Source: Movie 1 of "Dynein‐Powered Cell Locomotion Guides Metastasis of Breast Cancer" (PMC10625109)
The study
The authors film human breast cancer cells on printed collagen patterns that imitate aligned collagen fibres around tumours, and test what myosin and microtubule motors contribute to cell shape, adhesion and migration.

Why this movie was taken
It is a side-by-side test of two pattern designs, made before the drug experiments. The cells are MDA-MB-231, a metastatic human breast cancer line; no drug treatment is stated. Cells appear in grey transmitted light and carry no stated fluorescent marker. Green shows the collagen type-1 micropattern, printed on a soft polyacrylamide gel (shear modulus 8.6 kPa). One field holds both designs: parallel 1D lanes on the left, and on the right a 2D rhomboid grid of two lane sets crossing at 22°. Lanes are 1 µm wide, spaced 15 µm apart. The printed clock runs from 00:00:00 to 06:40:00 (h:min:s) over 61 frames, about 6 min 40 s per frame if evenly spaced. Scale bar 100 µm.

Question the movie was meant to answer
How do cell shape, movement and encounters between cells compare on the lanes and on the grid?

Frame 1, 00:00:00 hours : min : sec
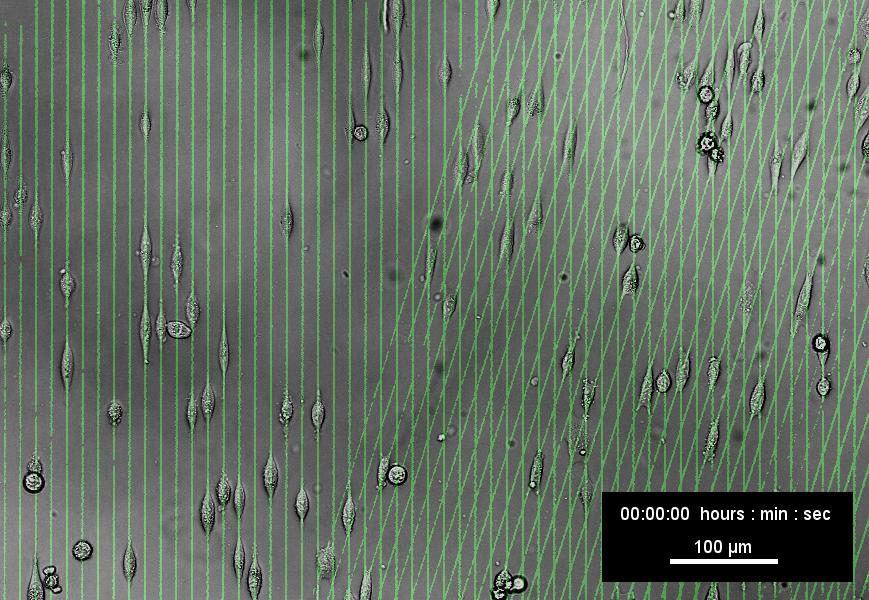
MDA-MB-231 breast cancer cells grip collagen type-1 through integrins, which cluster into adhesions linked to actin. In migrating cells of this kind, actin polymerisation pushes the front forward, myosin II contracts the cell body and frees the rear, and microtubules with their motors help maintain an elongated shape. Here the collagen sits on a soft gel that probably offers little other adhesion, so the printed lines largely decide where a cell can hold on. A lane leaves essentially two directions of travel, and cells that meet must stop, reverse or squeeze past. The grid adds crossings where a cell could grip two lane sets at once or change track, and the movie tests what that does to shape, movement and encounters.

The cells have already attached and polarised along the collagen. On the lanes most are slim spindles, the body bulging around a single line and tapering into a thin process at each end. Many grid cells are also elongated, but several are broader, with blunt or forked ends that reach neighbouring lines, suggesting adhesion to more than one. Scattered round, bright-edged cells on both designs are weakly attached, dividing or dying; one frame cannot say which. Direction and speed are likewise still unknown.

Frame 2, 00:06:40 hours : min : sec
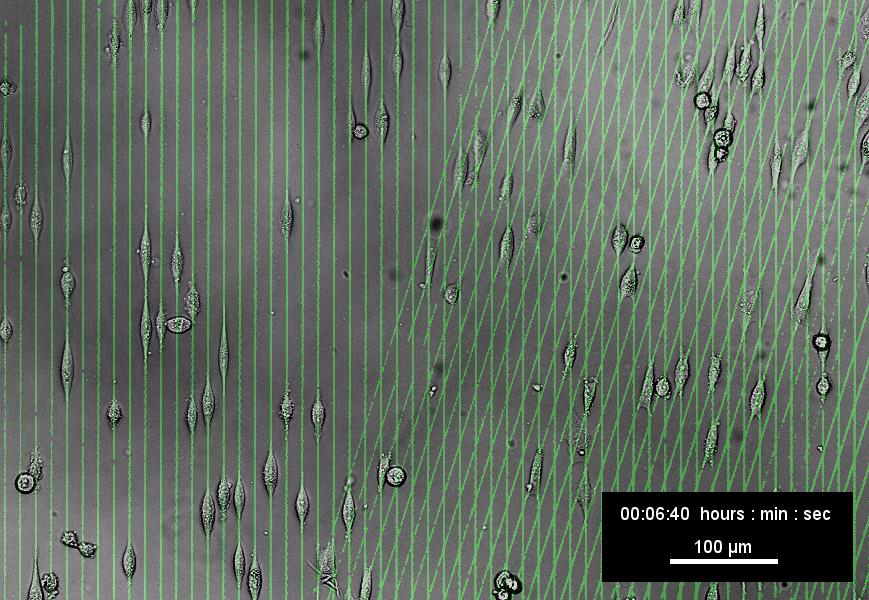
Two lane cells are in mitosis. Near the lower left, a bright-edged ball has become two blebbing bodies joined at a neck, so it has cleaved within this one interval, and the pair lies obliquely across two lanes. Higher up, another bright-edged cell is still a smooth oval bridging the gap between two spindle neighbours, with a band across its middle that the printed line partly covers. Chromosomes aligned in metaphase would fit, though without a DNA marker that is an inference. If so, its spindle lies across the lanes. On line patterns in HeLa cells, the spindle usually aligns with the line, guided by retraction fibres (PMC4910015), so contact with the neighbours may matter here.

Most spindles on both designs stay on their tracks and shift by only a few micrometres, so adhesion at both ends probably holds them nearly balanced. On the grid, one tapered cell near the border with the lanes shortens and rounds, consistent with myosin II contraction as its grip loosens; early mitotic rounding is possible too. The interval is too short to compare migration between the designs.

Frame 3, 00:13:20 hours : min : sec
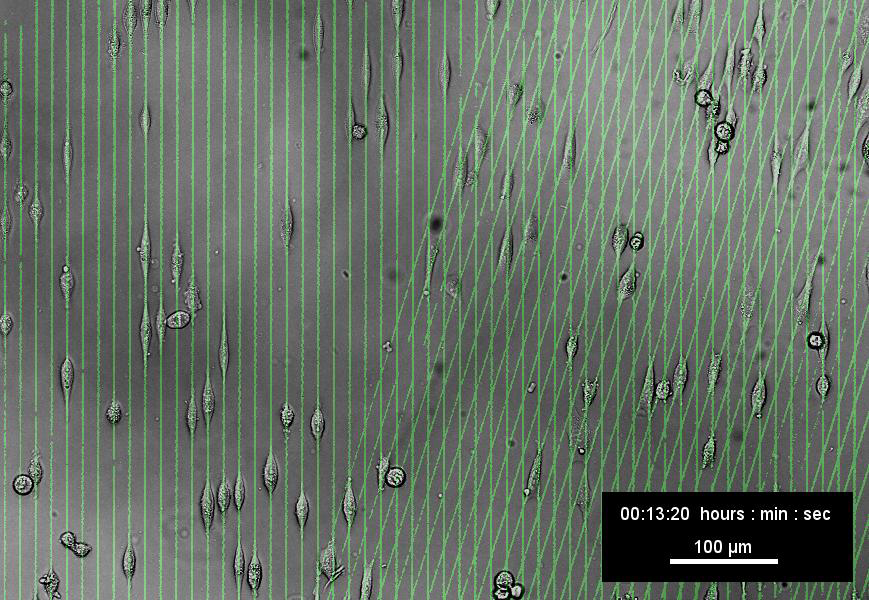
The oval lane cell is still undivided, now showing a single pale band across its middle and no cleavage furrow. Metaphase, with chromosomes lined up before separation, is the likely stage, although the printed line over the cell makes the band hard to judge. Its long axis has tilted slightly, so the spindle may be turning with the cell. The two lower-left daughters are still rounded and joined by a narrow neck, so re-adhesion has hardly begun there.

Lane cells are starting to move in both directions along their lines. Two spindles shift by roughly 7–10 µm in opposite directions, one with a visibly shortened trailing process, as expected when rear adhesions release and myosin II pulls the body forward. Most others barely advance.

On the grid, the cell near the border that had rounded is pale again, suggesting it flattened and arguing against mitotic rounding. Nearby, a broad cell and its neighbour shorten, perhaps by contraction.

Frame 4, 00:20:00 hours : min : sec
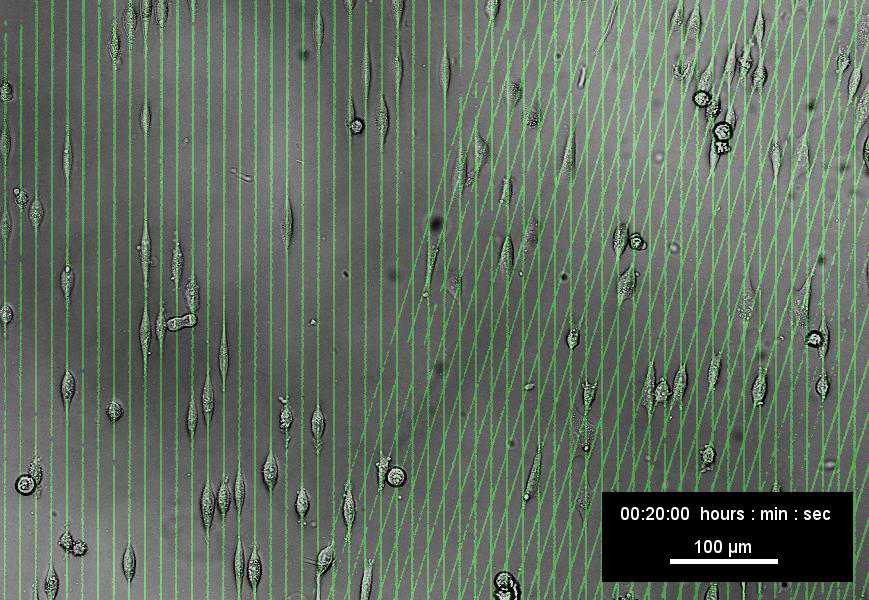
The dividing cell on the lanes has entered cytokinesis. The single oval is now a dumbbell pinched at its middle, with a band in each half that probably marks separated chromosomes. This supports the metaphase reading and places anaphase onset within this interval. In animal cells, the spindle directs RhoA to the equator, where an actin and myosin II ring draws the furrow inward. Elongation lies almost at right angles to the lanes, so the future daughters sit over adjacent lines and could take separate tracks. They are still joined and rounded.

Migration remains modest. One lane spindle advances roughly 10 µm with its tapered shape intact, while most others barely shift. Near the border of the designs, a broad, fork-ended cell gathers into a compact body with a tail, and one grid cell shortens and rounds. Both changes suggest lost adhesion followed by contraction, though early mitotic rounding remains possible in the second.

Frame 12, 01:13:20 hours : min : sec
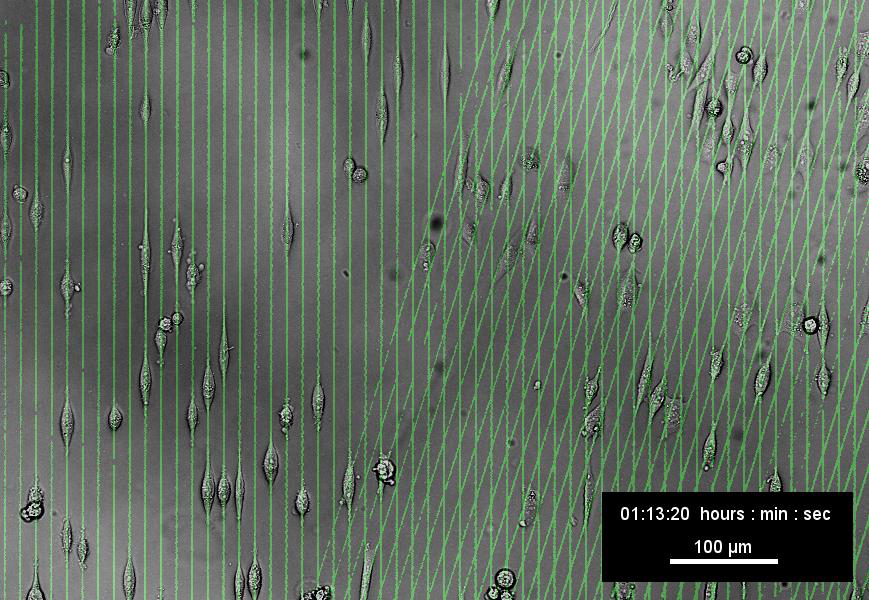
Two pairs of lane sisters now differ in how they re-adhere. The lower-left daughters each taper onto their own line by about 00:40 and are spindles on adjacent lanes by 00:46, a clean split onto separate tracks. The daughters of the 00:20 division fare worse. Just after furrowing they stretch apart on a thin connection, one bending along a neighbour's lane, which probably pulled the bridge taut. They then draw back together and are now two bright-edged balls beside a spindle cell. A persisting bridge plus cortical tension and weak re-adhesion could explain the recoil; whether they have fully severed is unclear.

Other rounded cells near the lower-left lanes and the border became lobed late in the interval, consistent with division or blebbing.

On the lanes, two spindles advance about 35–45 µm in the same direction (roughly 0.7–0.8 µm/min), keeping slim shapes, as expected if front extension and rear release are coordinated. Many others remain nearly stationary. Grid cells change shape more: in one group of three, a cell becomes broad and flat while its neighbours taper, and a compact cell re-elongates, arguing against mitotic rounding there.

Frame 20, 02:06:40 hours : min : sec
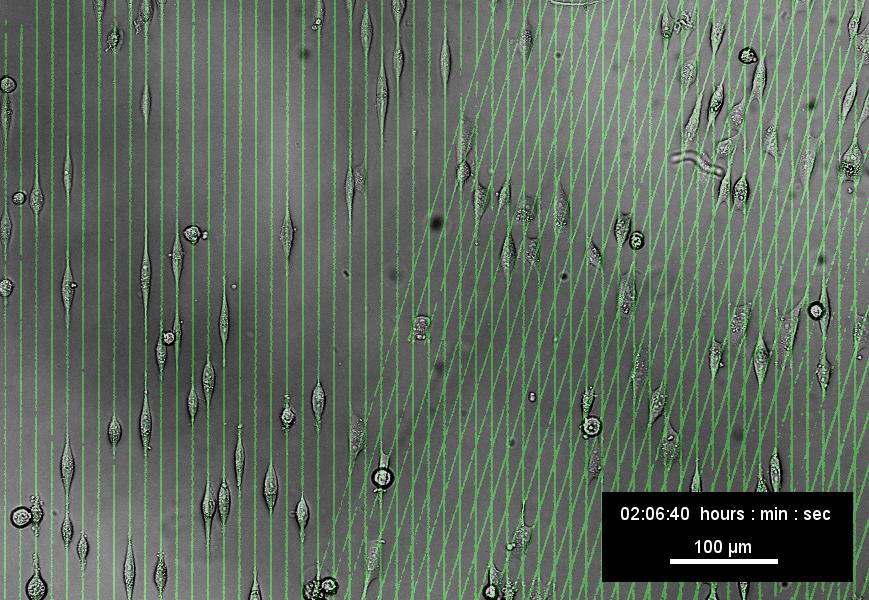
The division of the oval lane cell has ended unequally. One daughter re-adheres at about 01:20 and stretches along the neighbouring line, while its sister stays a bright-edged ball touching cells on both sides. Access to collagen, and integrin re-attachment to it, probably limits the slower one. Beside them, a heavily blebbing lane spindle retracts its processes and is a bright ball by 02:00, so this cell has lost most of its hold; injury or mitotic rounding could do this.

One lane spindle shows stop-start crawling. It shortens and jumps roughly 15–20 µm, then slows and re-elongates, consistent with sudden rear release and myosin II contraction. Another advances about 40 µm, compacts on nearing a cell on the same line, then stalls tip-to-tip. The neighbour backs off slightly but neither passes, so either contact inhibition or simple blockage fits.

At the grid border, a broad cell spanning adjacent lines travels about 70 µm (1.3 µm/min), so multi-line adhesion need not slow migration. A grid cell has rounded for over 30 minutes, possibly in mitosis. The lobed lower-left and border cells smooth into single spheres, favouring earlier blebbing over division.

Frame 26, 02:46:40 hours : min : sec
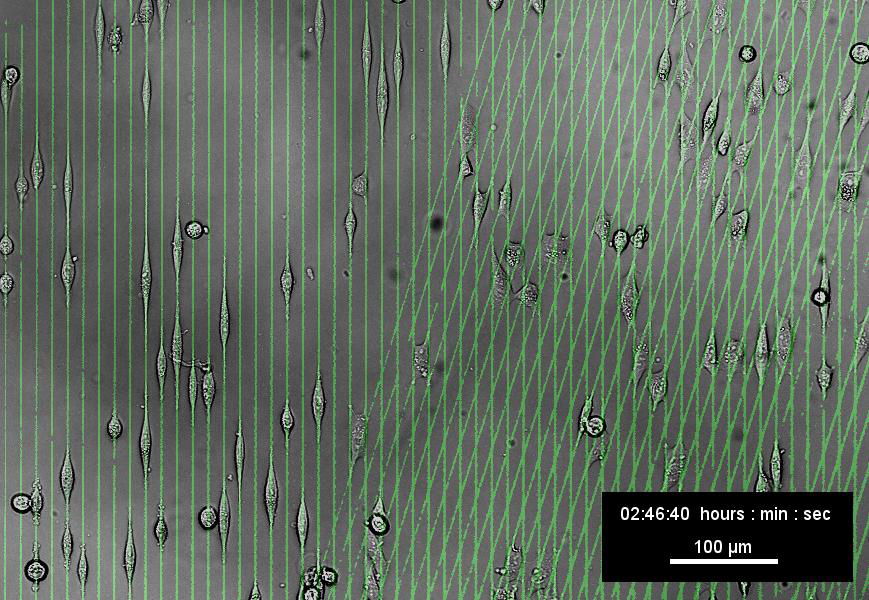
Cells on the lanes are switching between gripping and letting go. One slim spindle rounds into a bright-edged ball within about 13 minutes while its neighbour stays stretched. This fits mitotic entry, when adhesions are dismantled and cortical tension rises, though detachment is possible. Conversely, a small ball at the left edge re-spreads into a spindle.

The slower daughter of the first oval cell slides against its sister, turns teardrop-shaped at 02:26 and is no longer separate at 02:33, while the sister's body becomes longer and stouter there. It may have fused back, or spread over the same line. In detached fibroblasts, failed abscission can leave binucleate cells (PMC6702736), but nuclei are not resolved here. At 02:33 a crooked strand about 40 µm long also lies across three lanes, whole and without precursor. Similar curved fibres drift past the grid at 02:06, so it is probably a loose fibre snagged on cells; a remnant of the missing daughter is less likely.

One isolated lane spindle crawls steadily about 40 µm (roughly 1 µm/min), so front and rear adhesion turnover is probably balanced.

On the grid, several broad neighbours shift about 35–45 µm in the same direction, some flattening across several lines. Another cell travels about 50 µm, draws alongside an elongated neighbour without stalling, then compacts. Extra tracks probably let it bypass. The rounded grid cell has not divided after 80 minutes, so any mitosis there is slow.

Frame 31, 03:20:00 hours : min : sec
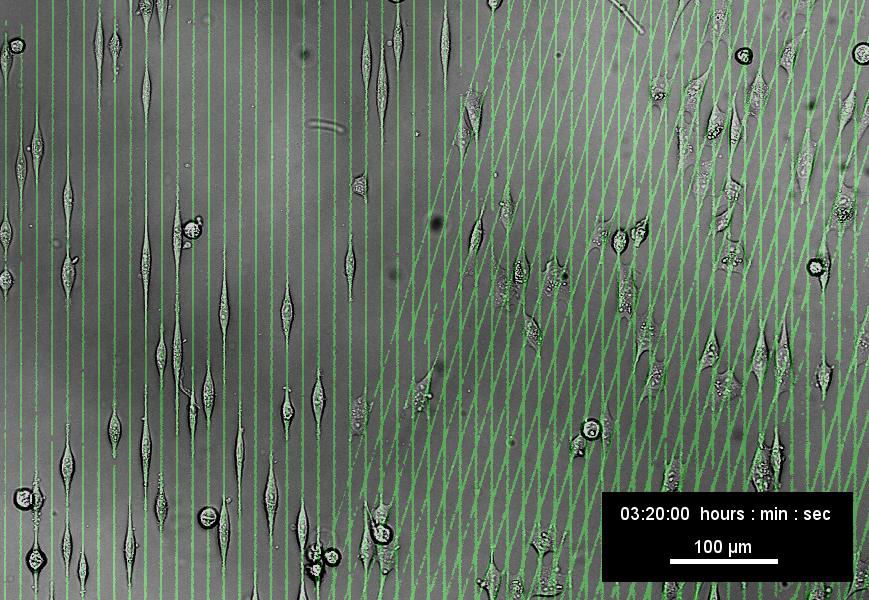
Another division is now likely on the lanes. A bright-edged ball beside a spindle has stayed rounded on its line and now shows a single band across its middle, at right angles to the printed line and so not caused by it. This suggests chromosomes aligned in metaphase, but it has no furrow yet.

Lane cells otherwise crawl by rear release and re-extension. One spindle travels about 35 µm, becomes compact, then tapers again; another shifts roughly 25 µm more evenly. The crooked strand slips off one lane cell and catches on another, keeping its length, as a snagged fibre would; a bridge between two particular cells would not change partners.

On the grid, several broad cells shift about 30 µm. One flattens into a blunt square with concave edges. On biaxial collagen lines, carcinoma cells take such polygonal shapes when contractile tension pulls between adhesions on several lines (PMC6244288). In two encounters, cells move from end-to-end to side-by-side, supporting the idea that extra tracks relieve blockage. The long-rounded grid cell is still single, but a bar crosses it at 03:13, so a slow mitosis remains possible there.

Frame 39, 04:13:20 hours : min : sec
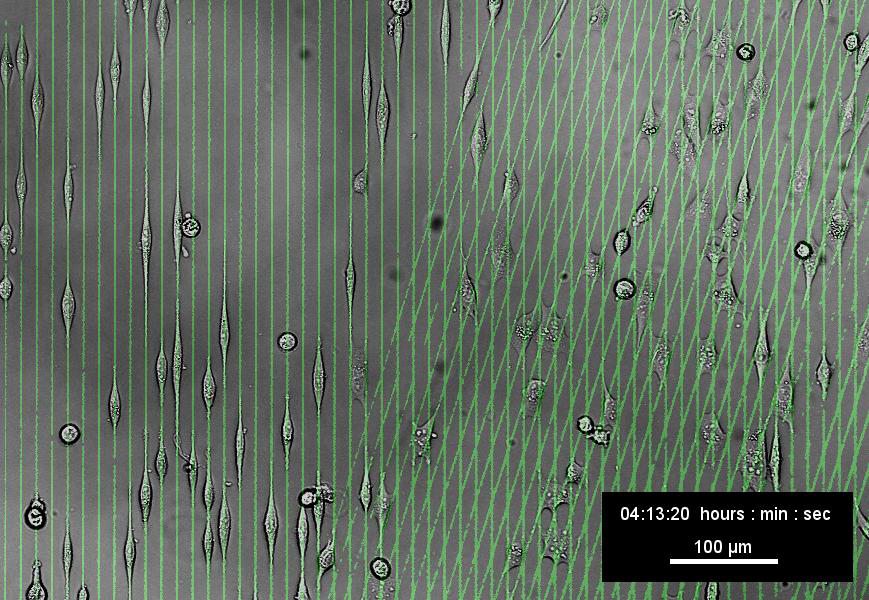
The lane division is confirmed: within about 7 minutes the metaphase cell elongates with paired bands, consistent with anaphase, and by 03:33 it has furrowed to a thin bridge. Unlike the oval cell's division, its axis follows the lane. Both daughters re-spread into spindles end-to-end on that line by about 04:07, so integrin re-attachment is quick here. Two more lane spindles shorten into smooth balls without leaving their lines and stay round for at least 20 minutes, probably entering mitosis. One of them is the cell that had stalled tip-to-tip: it first backs away from its neighbour, so that encounter ends in reversal. A grid cell also rounds.

On adjacent lanes, two spindles pass in opposite directions, each travelling about 40 µm, so blockage is confined to shared tracks. Another crawls about 55 µm with the crooked strand still caught on it, showing that the load does not stop it.

On the grid, broad neighbours move roughly 40–45 µm together, still spanning several lines. The long-rounded cell there at last divides: it elongates at 04:06 and by 04:13 is two touching bodies, one smooth and one ragged with blebs. Cleavage comes about 2 h 40 min after it rounded, so its mitosis was probably delayed.

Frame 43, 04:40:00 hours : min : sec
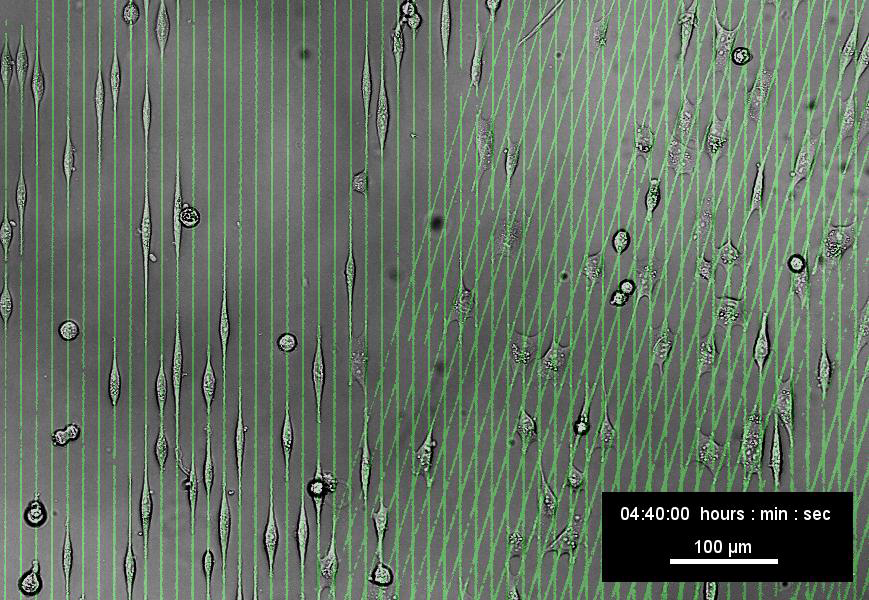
Mitosis now shows up clearly on both designs. Of the two grid bodies seen at 04:13, the smooth one stretches into a spindle along a line by 04:26–04:33, so it was a viable daughter, while its blebbing sister stays a small bright ball and may be dying. A second grid cell elongates and pinches by 04:26, and two separate-looking spheres lie along the line direction by 04:33. They then tilt, as expected of daughters that are weakly attached and have not re-spread. On the lanes, one of the two rounded spindles stays a ball until 04:33 and is a dumbbell lying across the lanes by 04:40, confirming its suspected mitosis. Lane divisions have now gone oblique, across, along and across, so a 1 µm line seems to set the division axis only weakly, perhaps because a rounded cell keeps little adhesion to guide its spindle. The other ball remains undivided. A further lane spindle shortens and rounds within about 13 minutes, probably entering mitosis.

Grid cells keep remodelling. Near the border, a slim cell flattens and broadens, while another grid cell spreads into a blunt square with concave edges, consistent with actomyosin tension between adhesions on several lines. Most lane spindles advance less than about 20 µm, but one covers nearly 30 µm (1 µm/min).

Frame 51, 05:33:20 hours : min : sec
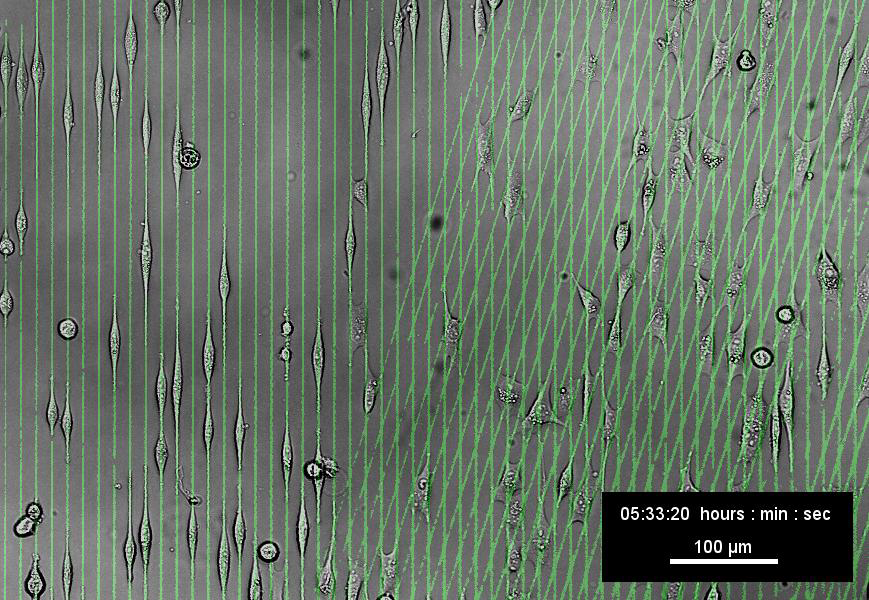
Division outcome here seems to depend on where daughters re-adhere as well as on the division axis. On the lanes, the daughters from the 04:40 dumbbell swivel while still round, lying along the lane from 04:46 to 05:00 and side by side by 05:06. They then spread on adjacent lines by 05:26, like the first lower-left pair. Weak adhesion during rounding probably permits this turning before integrins anchor each cell. Another lane ball becomes two by 05:06; at 05:33 they remain small and beaded along their line, so division is likely but blebbing is not excluded.

The grid daughters re-spread about 35–45 minutes after cleavage, much like the lane pair. They taper end-to-end and draw their bodies apart, but at 05:33 a thin process still links them. Elsewhere on the grid, a slim spindle rounds within 20 minutes and stays spherical, consistent with mitotic entry. The blunt, square grid cell moves about 30 µm and narrows, so its multi-line shape is reversible, probably as side adhesions release.

Cells also move passive loads. The lane cell that lost its grip by 02:00 is still a ball and shifts about 55 µm in step with the crawling spindle it touches, so it is probably carried. By contrast, the cell that had dragged the crooked strand crawls away from 05:20 and leaves it behind.

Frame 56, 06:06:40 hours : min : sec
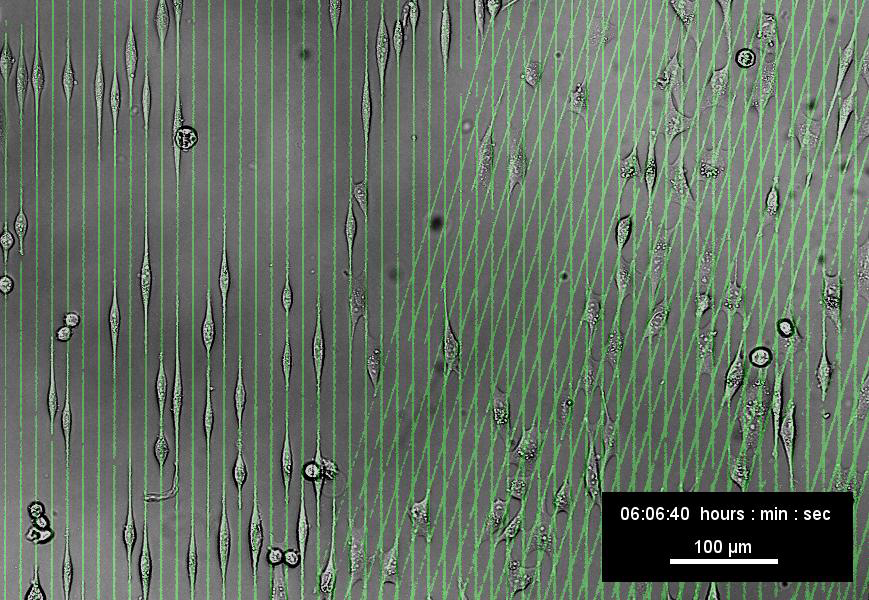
Lane cells are completing division and re-adhering at different rates. The beaded pair re-spreads into spindles on one line by 05:46, and their bodies then separate from about 25 to 60 µm, so division fits far better than the blebbing I left open. A ball between lanes shows a slanting metaphase-like band, then paired bands at 05:46 (probably anaphase), and is cleaved by 05:53. Its still-round daughters swing from oblique to along the lanes and past it by 06:06, again showing that weak adhesion lets sisters turn after cleavage. A second ball splits across the lanes between 06:00 and 06:06, while a left-edge spindle rounds by 05:40, probably entering mitosis. At the lower left, a cell rounded since the start bends and stretches into two ragged lobes by 05:46, perhaps a long-delayed division.

The crooked strand, now free of the cell that dragged it, pivots on its fixed upper end while its lower end swings across the lanes, as a loose fibre pinned at one point would.

On the grid, a star-shaped cell spanning several lines loses its arms and compacts while shifting about 30 µm, probably as adhesions release under myosin II tension. The recently rounded cell there now shows a central bar but has not divided.

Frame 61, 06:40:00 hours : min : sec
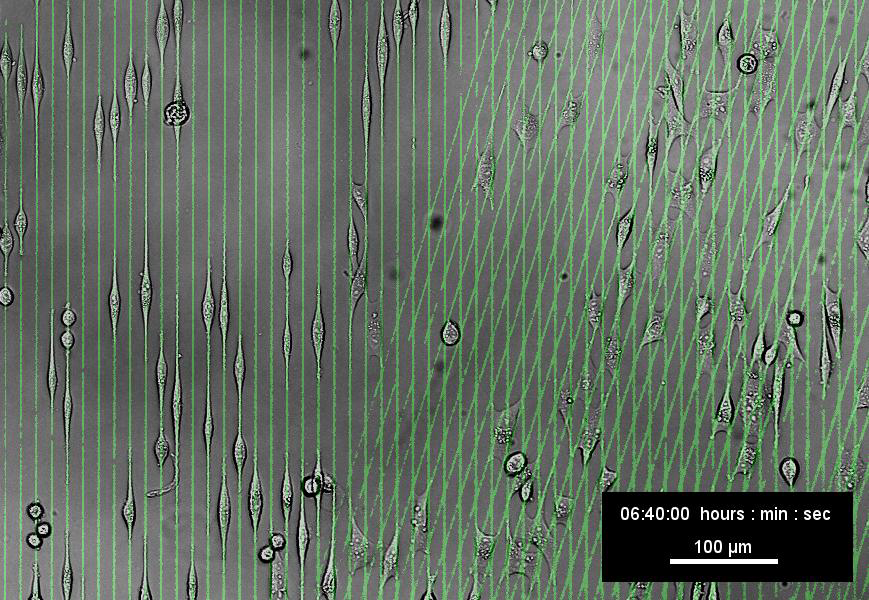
Crossings on the grid let a cell change track. Near the right side of the grid, a compact upright spindle briefly broadens, then by 06:26 re-extends along an oblique line with a long process at each end. New integrin adhesions on the second lane set, followed by release from the first, probably drive this turn. Lane spindles have no such option, and most shift only modestly.

The recently rounded grid cell does divide: it pinches by 06:13, is two spheres by 06:20, and one daughter starts to re-spread by 06:33, followed by the other at 06:40. Two lane pairs are slower. One has swung back along its lane by 06:13 and another turns oblique, but both remain round after more than 30 minutes, presumably for want of adhesion. At the lower left, the ragged lobes settle into two smooth balls by 06:20, which supports a late division there.

Three more grid cells turn from tapered to round in the last step, about 7 minutes. Mitotic entry is plausible, but such abrupt rounding, and another grid cell that compacts at 06:33 and tapers again by 06:40, also fit contraction with adhesion loss.

